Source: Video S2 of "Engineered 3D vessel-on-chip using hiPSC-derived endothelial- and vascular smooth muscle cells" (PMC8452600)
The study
The authors mix endothelial cells and vascular smooth muscle cells, both derived from human induced pluripotent stem cells, in a fibrin gel inside a microfluidic chip, where they form a 3D microvascular network, and test the structure and function of that network.

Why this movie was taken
It is part of the functional test of the smooth muscle cells in the chip. Endothelial cells carry mCherry (gray) and mark the vessel network; smooth muscle cells express the calcium sensor GCaMP6f (green, brighter when intracellular calcium rises). Two panels side by side, different fields: left, "Medium refreshment" (endothelial growth medium EGM-2 alone); right, "Endothelin-I (1 µM)", a vasoconstrictor, given together with medium refreshment. Liquid is supplied by gravity-driven flow. The matching figure uses confocal images at 20× and plots stimulation at 5 s; whether this applies to the movie is not stated. Cultures were probably at day 7. No clock is printed and the frame interval is not given. Scale bars 100 µm.

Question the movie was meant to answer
Does calcium in the smooth muscle cells change over time under each of the two treatments, and if so, where, when and for how long?

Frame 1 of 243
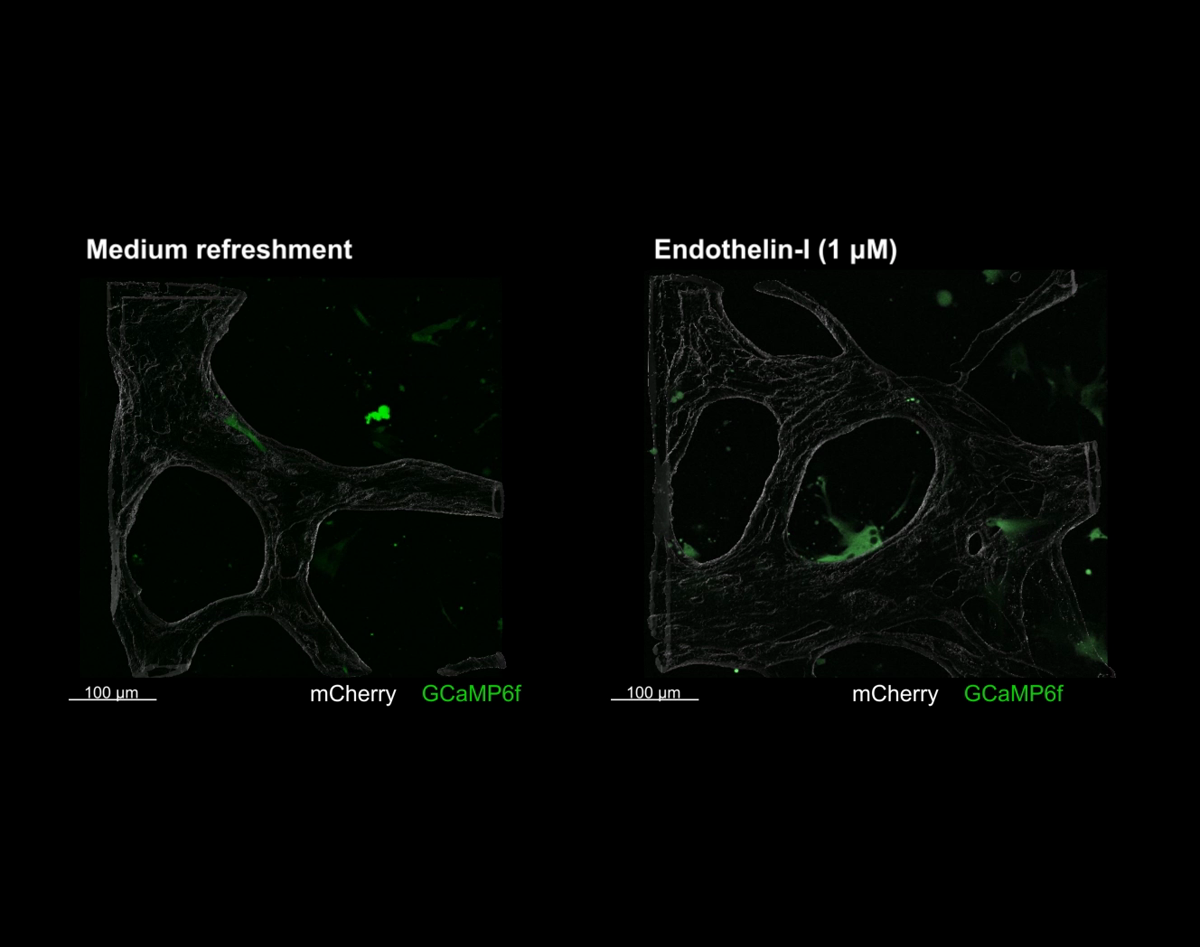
The endothelial cells have joined into branching vessels that loop around islands of fibrin gel, with mCherry outlining their walls and what look like open cut ends at the field edges. Smooth muscle cells sit sparsely among them: a spindle-shaped one lies along a vessel wall in the medium field, while in the endothelin field a large, branched cell is spread against the rim of a gel island and others lie over the vessels or out in the gel. Coverage looks patchy, although cells with low calcium or little sensor could go unseen.

In smooth muscle generally, endothelin-1 acts mainly through Gq-coupled ETA receptors. IP3 releases calcium from the sarcoplasmic reticulum, calcium entry sustains the rise, and calmodulin activates myosin light-chain kinase to drive contraction. Medium refreshment controls for flow and fresh growth factors, which might raise calcium themselves.

Most visible muscle cells now give dim to moderate GCaMP6f signal, consistent with rest, but one frame cannot separate calcium from sensor expression, and whether stimulation has begun is unknown. The large cell's brightness may therefore be its baseline; its round dark holes are probably vacuoles or a nucleus excluding the sensor. The compact, very bright clump in the medium field is more likely dying cells or debris than a responding cell.

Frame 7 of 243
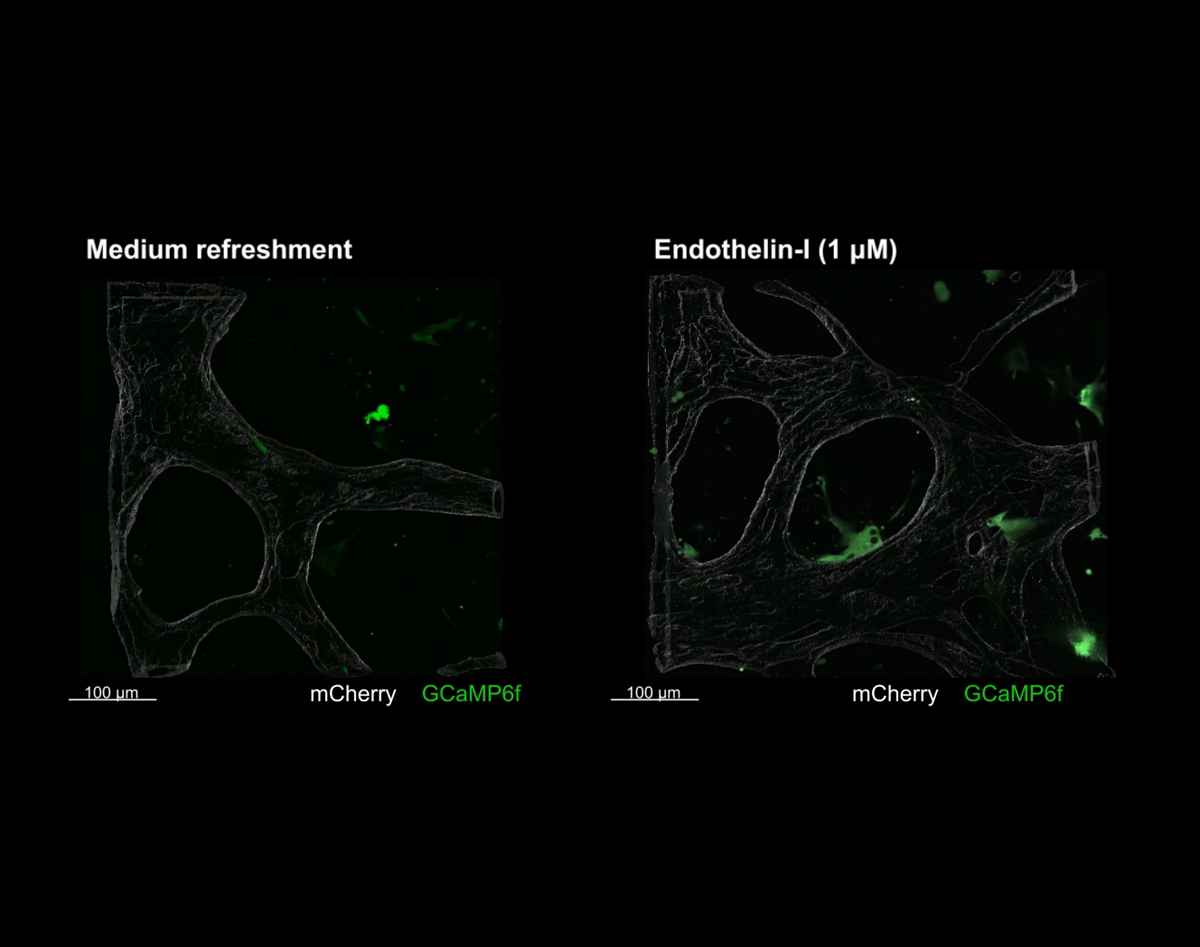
Calcium is now rising in several smooth muscle cells of the endothelin field, just after something moves the gel. A rounded body near the thin sprout is suddenly pushed about 8 µm and stretched, while the clump in the medium field shifts slightly at the same moment, probably as liquid arrives in both chips. Two frames later the two outer-edge cells, one in the gel and one beside the lower vessel, turn sharply bright together, and the cell over the vessel near the small gel opening begins to follow. Separate cells rising together so soon after the disturbance suggests a shared trigger, probably endothelin and IP3-driven store release, although flow itself cannot yet be excluded.

The large branched cell at the gel rim stays near its starting level, supporting the idea that its brightness is baseline. It may be reached later, lack receptors or be unhealthy.

In the medium field no cell newly fires. The spindle cell on the vessel wall loses signal first at its trunk end while the side-branch end still brightens, so it is probably finishing a calcium wave that began before the disturbance. The mCherry outline does not shift even while the body and clump do, so it is probably a still image and cannot report constriction.

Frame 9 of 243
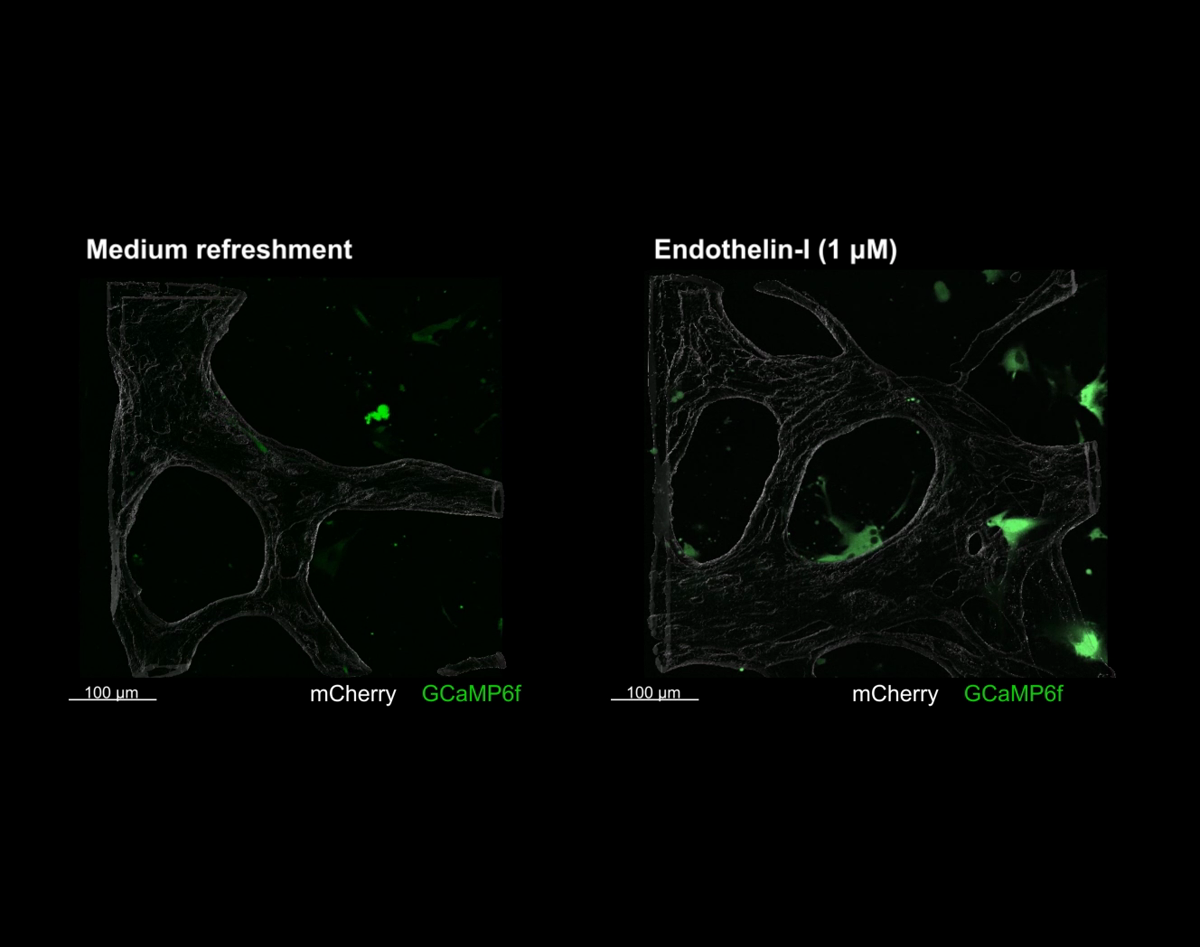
The calcium response in the endothelin field is spreading to more smooth muscle cells and climbing in those already active. The cell over the vessel, only partly lit before, now shows strong GCaMP6f signal through its whole body, and the two outer-edge cells are brighter over a wider area. A fourth cell, in the gel near the thin upper sprout, goes from barely visible to clearly bright, and a sliver beside the upper vessel corner lights up. Signal filling whole cell bodies fits global store release through IP3 receptors, probably reinforced by calcium-induced release; in cultured rat aortic muscle, endothelin-1 empties the store in regenerative waves through IP3 receptors (PMC3567057).

The cell over the vessel keeps pace with the outer-edge cells, and the cell near the sprout lags them by only about a frame. Such near-simultaneous onset fits endothelin reaching this side of the field almost at once, with small differences in sensitivity or access. The large vacuolated cell on the gel rim still does not change.

In the medium field no cell rises and the spindle cell's old wave keeps draining, so refreshment alone has triggered nothing visible yet.

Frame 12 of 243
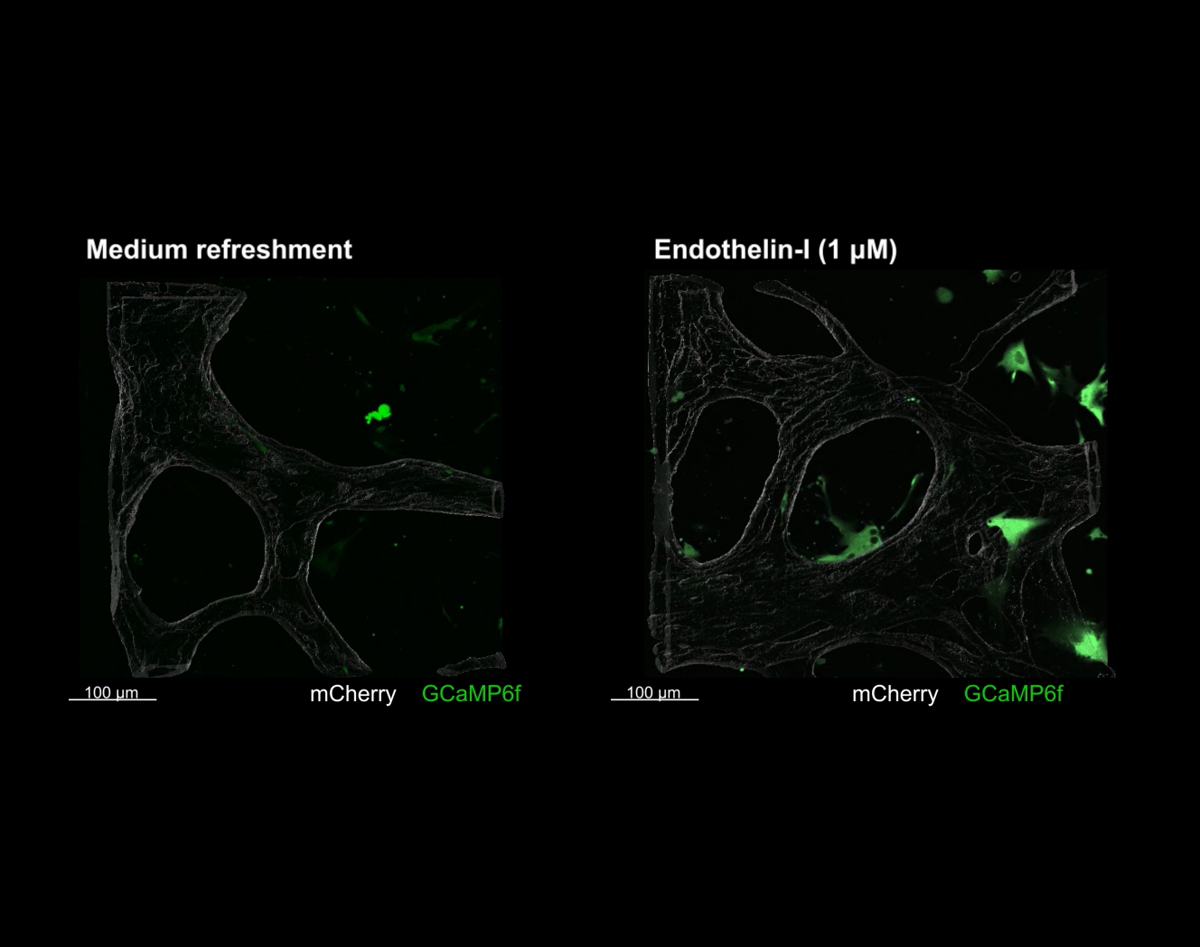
Calcium release is now recruiting smooth muscle cells deeper into the endothelin field. The cell near the thin sprout climbs quickly to strong GCaMP6f signal around a dark nucleus, where the sensor is probably sparser, and a slender neighbour lights up between it and the outer-edge cell. Farther in, a slim cell in the vessel wall on the far side of the central gel island jumps to its full brightness, while the strand along that island, the wall on its near side and the faint cell below the one over the vessel are only starting. Some of these hug the vessel, the position expected of mural cells.

The far wall cell completing its rise before nearer cells argues against a simple endothelin front crossing from the outer edge. Vessels could carry the peptide quickly to some cells, or cells may differ in sensitivity. The early responders stay bright with little further gain, suggesting they are near their peak. The vacuolated cell's body remains steady; the brightening strand beside it could be its process or another cell.

In the medium field the spindle cell fades further, but a small cell in the upper wall of the side branch begins to light up, the first new rise there.

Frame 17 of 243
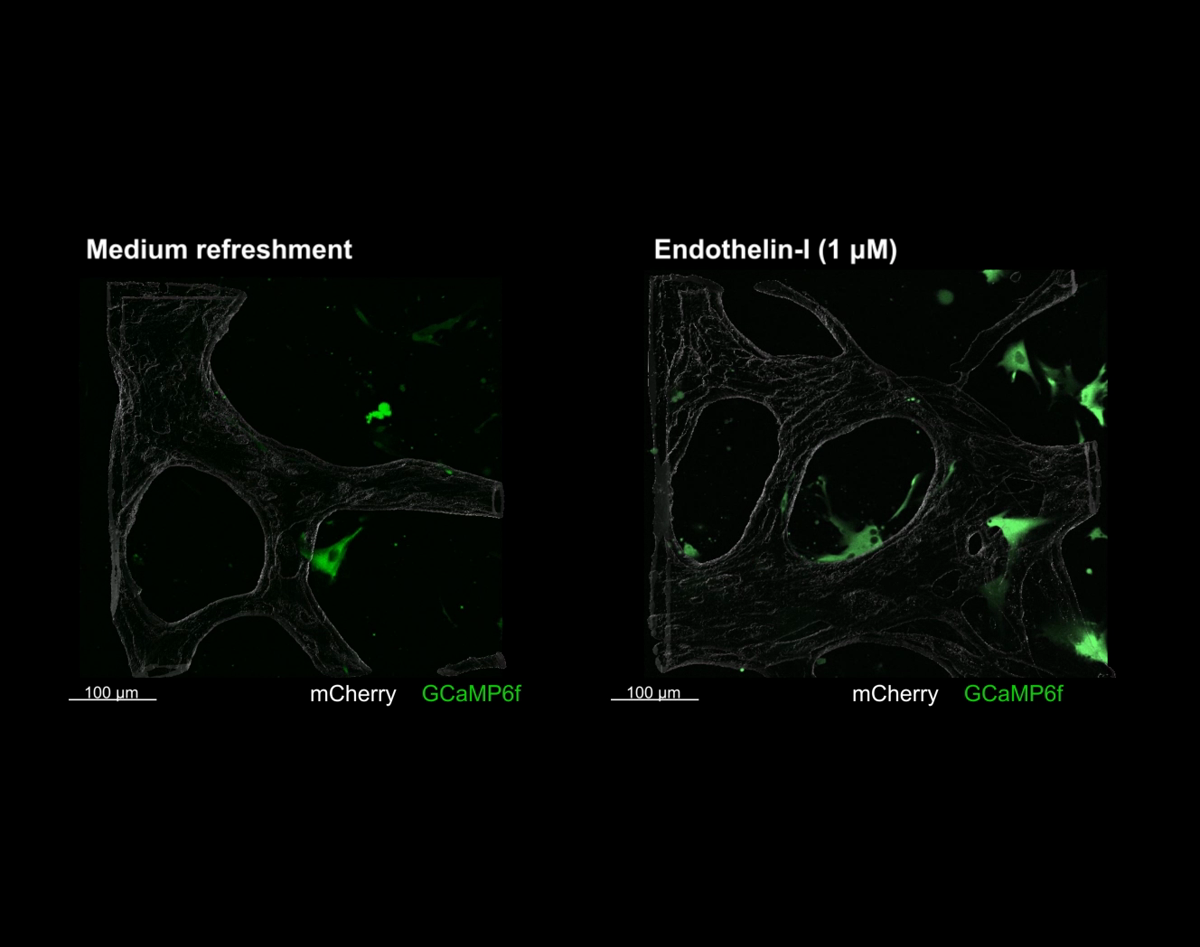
A smooth muscle cell in the medium field now fires its own calcium wave, so release is not exclusive to endothelin. This cell, in the gel with one end against the vessel branch, was barely visible. GCaMP6f signal first appears at its lower tip, next brightens its lower and vessel-side part, including a foot lying over the vessel, then within about a frame fills the body around a dark nucleus and runs out along the process pointing away. A front crossing one cell fits IP3- or ryanodine-receptor release that propagates as calcium triggers neighbouring stores.

The small cell in the side-branch wall has also risen to a steady level, while the spindle cell does not recover. Two separate cells responding a few frames apart could be spontaneous, or could be reacting to the flow or fresh growth factors.

In the endothelin field, the early responders remain bright, though the cell near the thin sprout already dips slightly from its peak, while the thin strand along the central gel island lights up over more of its length. The contrast so far is many cells rising nearly together versus two staggered ones.

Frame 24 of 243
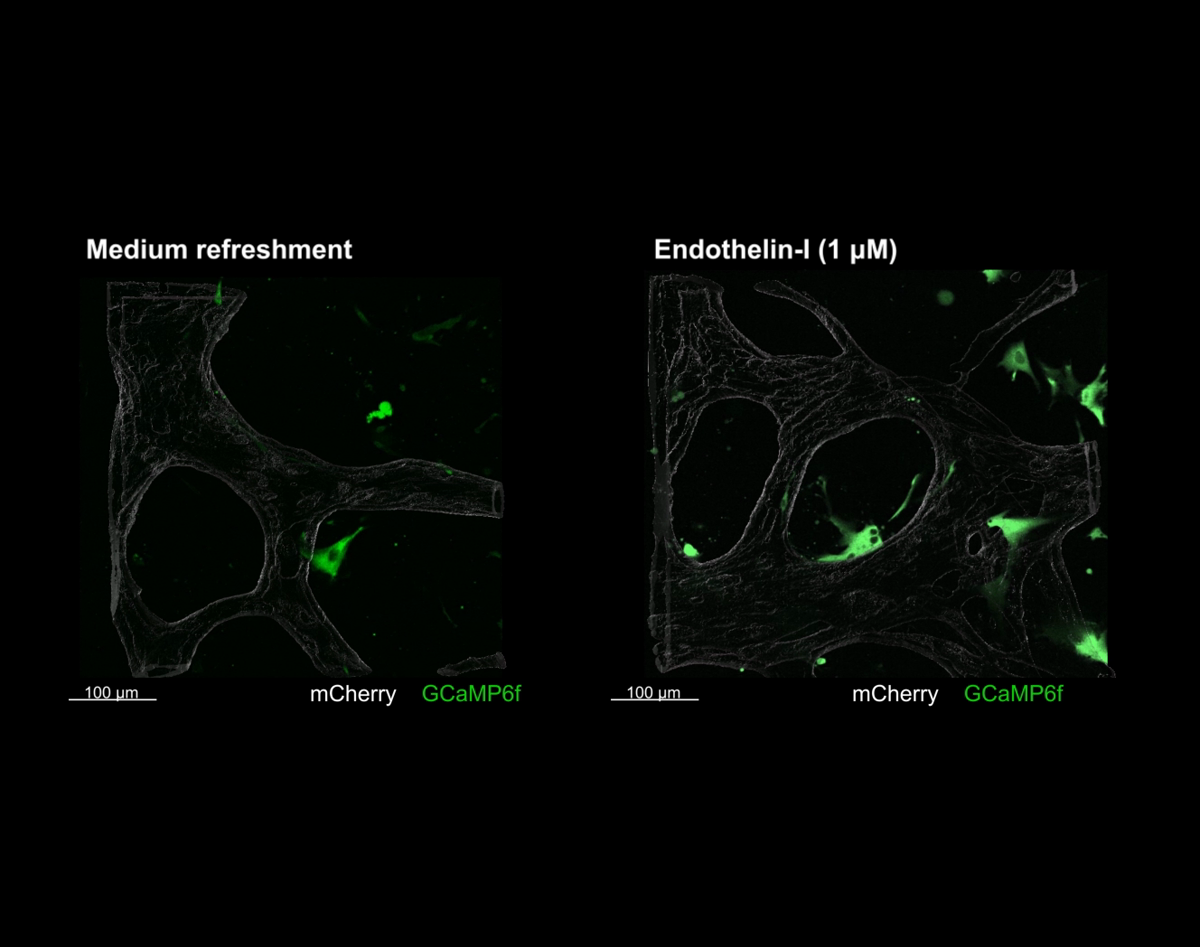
The large vacuolated cell on the central gel rim is now answering, later than its neighbours. Its GCaMP6f signal climbs over several frames across the whole body, while the round holes stay dark, so the sensor is still excluded there. This slow, uniform rise, over roughly a dozen frames rather than the three or four the early cells needed, fits store release building gradually, perhaps because endothelin penetrates the gel slowly or the cell has few receptors.

Small rounded cells in the far gel island and in the lower one also brighten. The far one starts before the large cell although it lies deeper, another sign that depth alone does not set the order; cell sensitivity or local access probably matters. Most early responders stay high, but the cell near the thin sprout has already lost about a quarter of its rise, so not every cell holds a plateau.

In the medium field, a small cell at the upper vessel edge lights up and another at the far field edge begins to rise, while the cell that fired dims very slightly. Refreshment alone is thus followed by scattered, staggered responses.

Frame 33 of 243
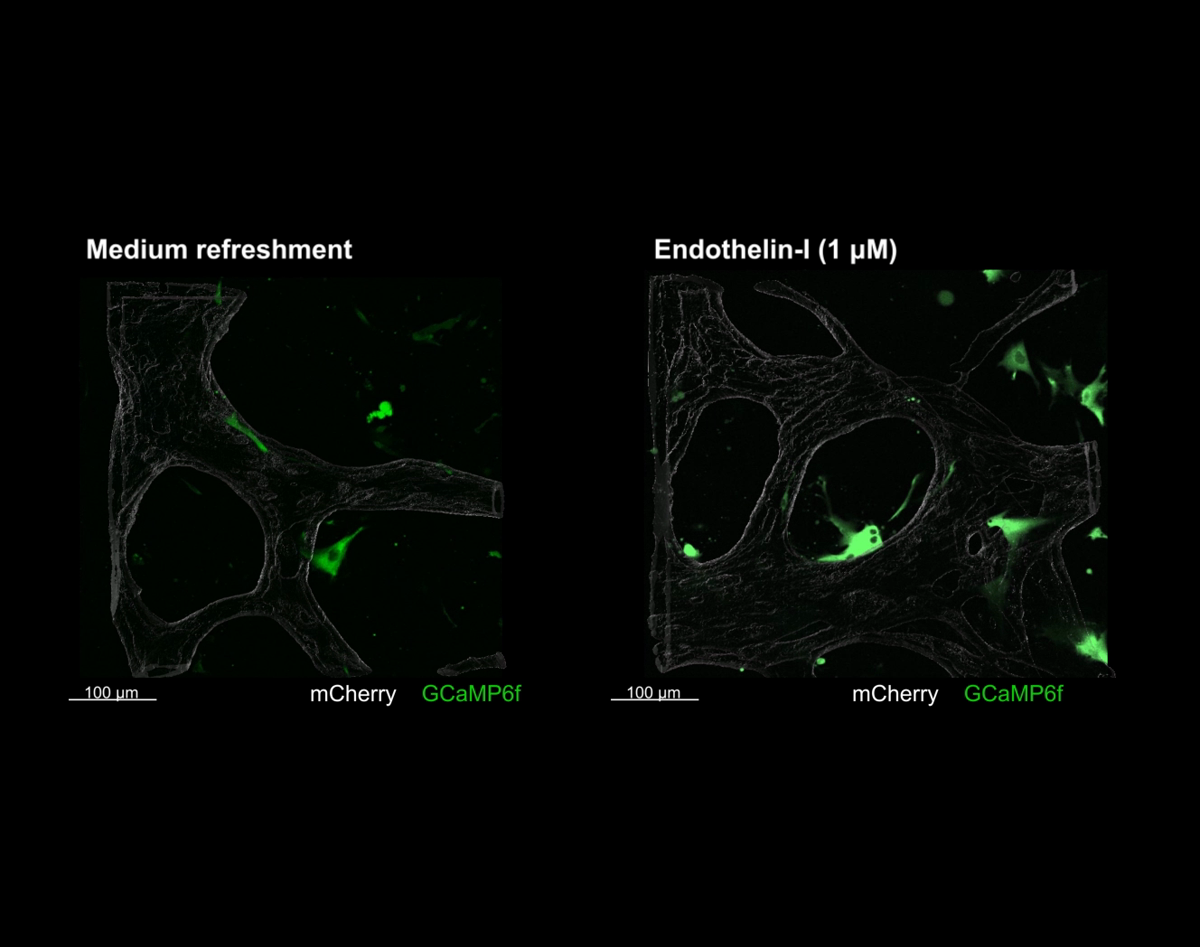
Calcium is falling further in some early responders of the endothelin field while the late one finishes rising. The cell near the thin sprout, its slender neighbours and the upper outer-edge cell lose some GCaMP6f signal, probably as SERCA and plasma-membrane pumps clear calcium and store release wanes, but they stay well above their starting level. The vacuolated cell gains further until parts of it saturate the image, and a small cell at the outer edge rises only now, so position near that edge does not guarantee an early response.

In the medium field, the spindle cell on the vessel wall, where the trunk curves into the side branch, fires a large new release. Signal reappears at the trunk end, reaches the side-branch end within about two frames and becomes brightest there, as expected of a fast propagating store release. The earlier fading wave ran the same way, so this cell has probably now released twice. The small cell at the upper vessel edge is dimming, so its rise was transient, while the one at the far field edge reaches its peak. Refreshment still accompanies staggered events, whether spontaneous or flow-related.

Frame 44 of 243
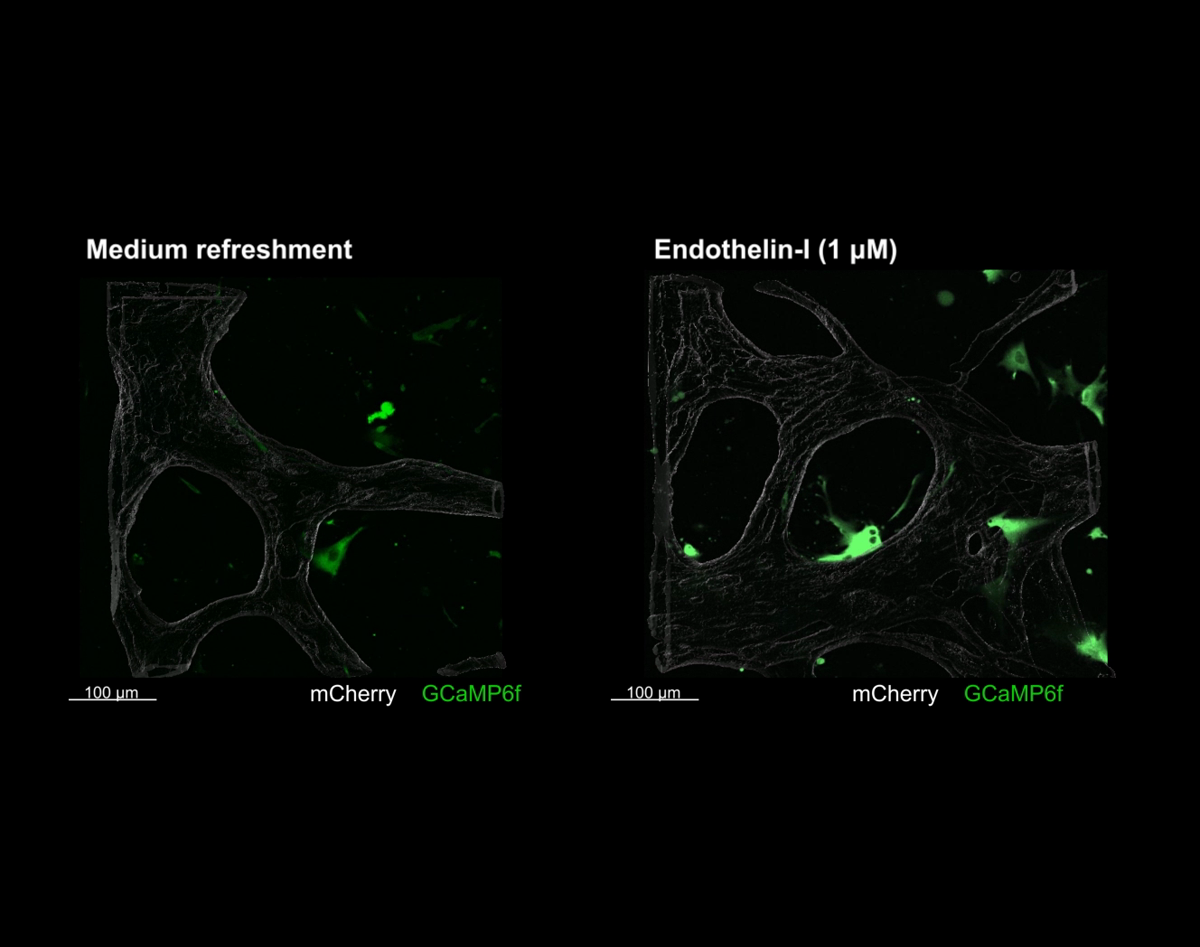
The smooth muscle cell on the medium-field vessel wall is now clearing the calcium it just released, so its response was a brief transient. GCaMP6f signal drops fastest at first, then more slowly, until only a faint streak remains, with the end nearest the side branch staying visible longest. That decline fits SERCA refilling the stores and plasma-membrane pumps exporting calcium once release stops. The cell in the gel that fired earlier loses only about a third of its signal, so recovery varies between cells even without endothelin. Meanwhile a faint cell beside the bright clump, a thin streak in the gel island and a small body by the vessel branch brighten, so new cells are still joining after refreshment.

In the endothelin field, the vacuolated cell holds at its peak and the cell over the vessel sags only slightly, but the outer-edge cells and the strand along the central gel island are clearly falling, the strand to about half its rise. Receptor signalling and calcium entry probably support the slower cells, although slow clearance could contribute, and saturation hides small changes in the vacuolated cell.

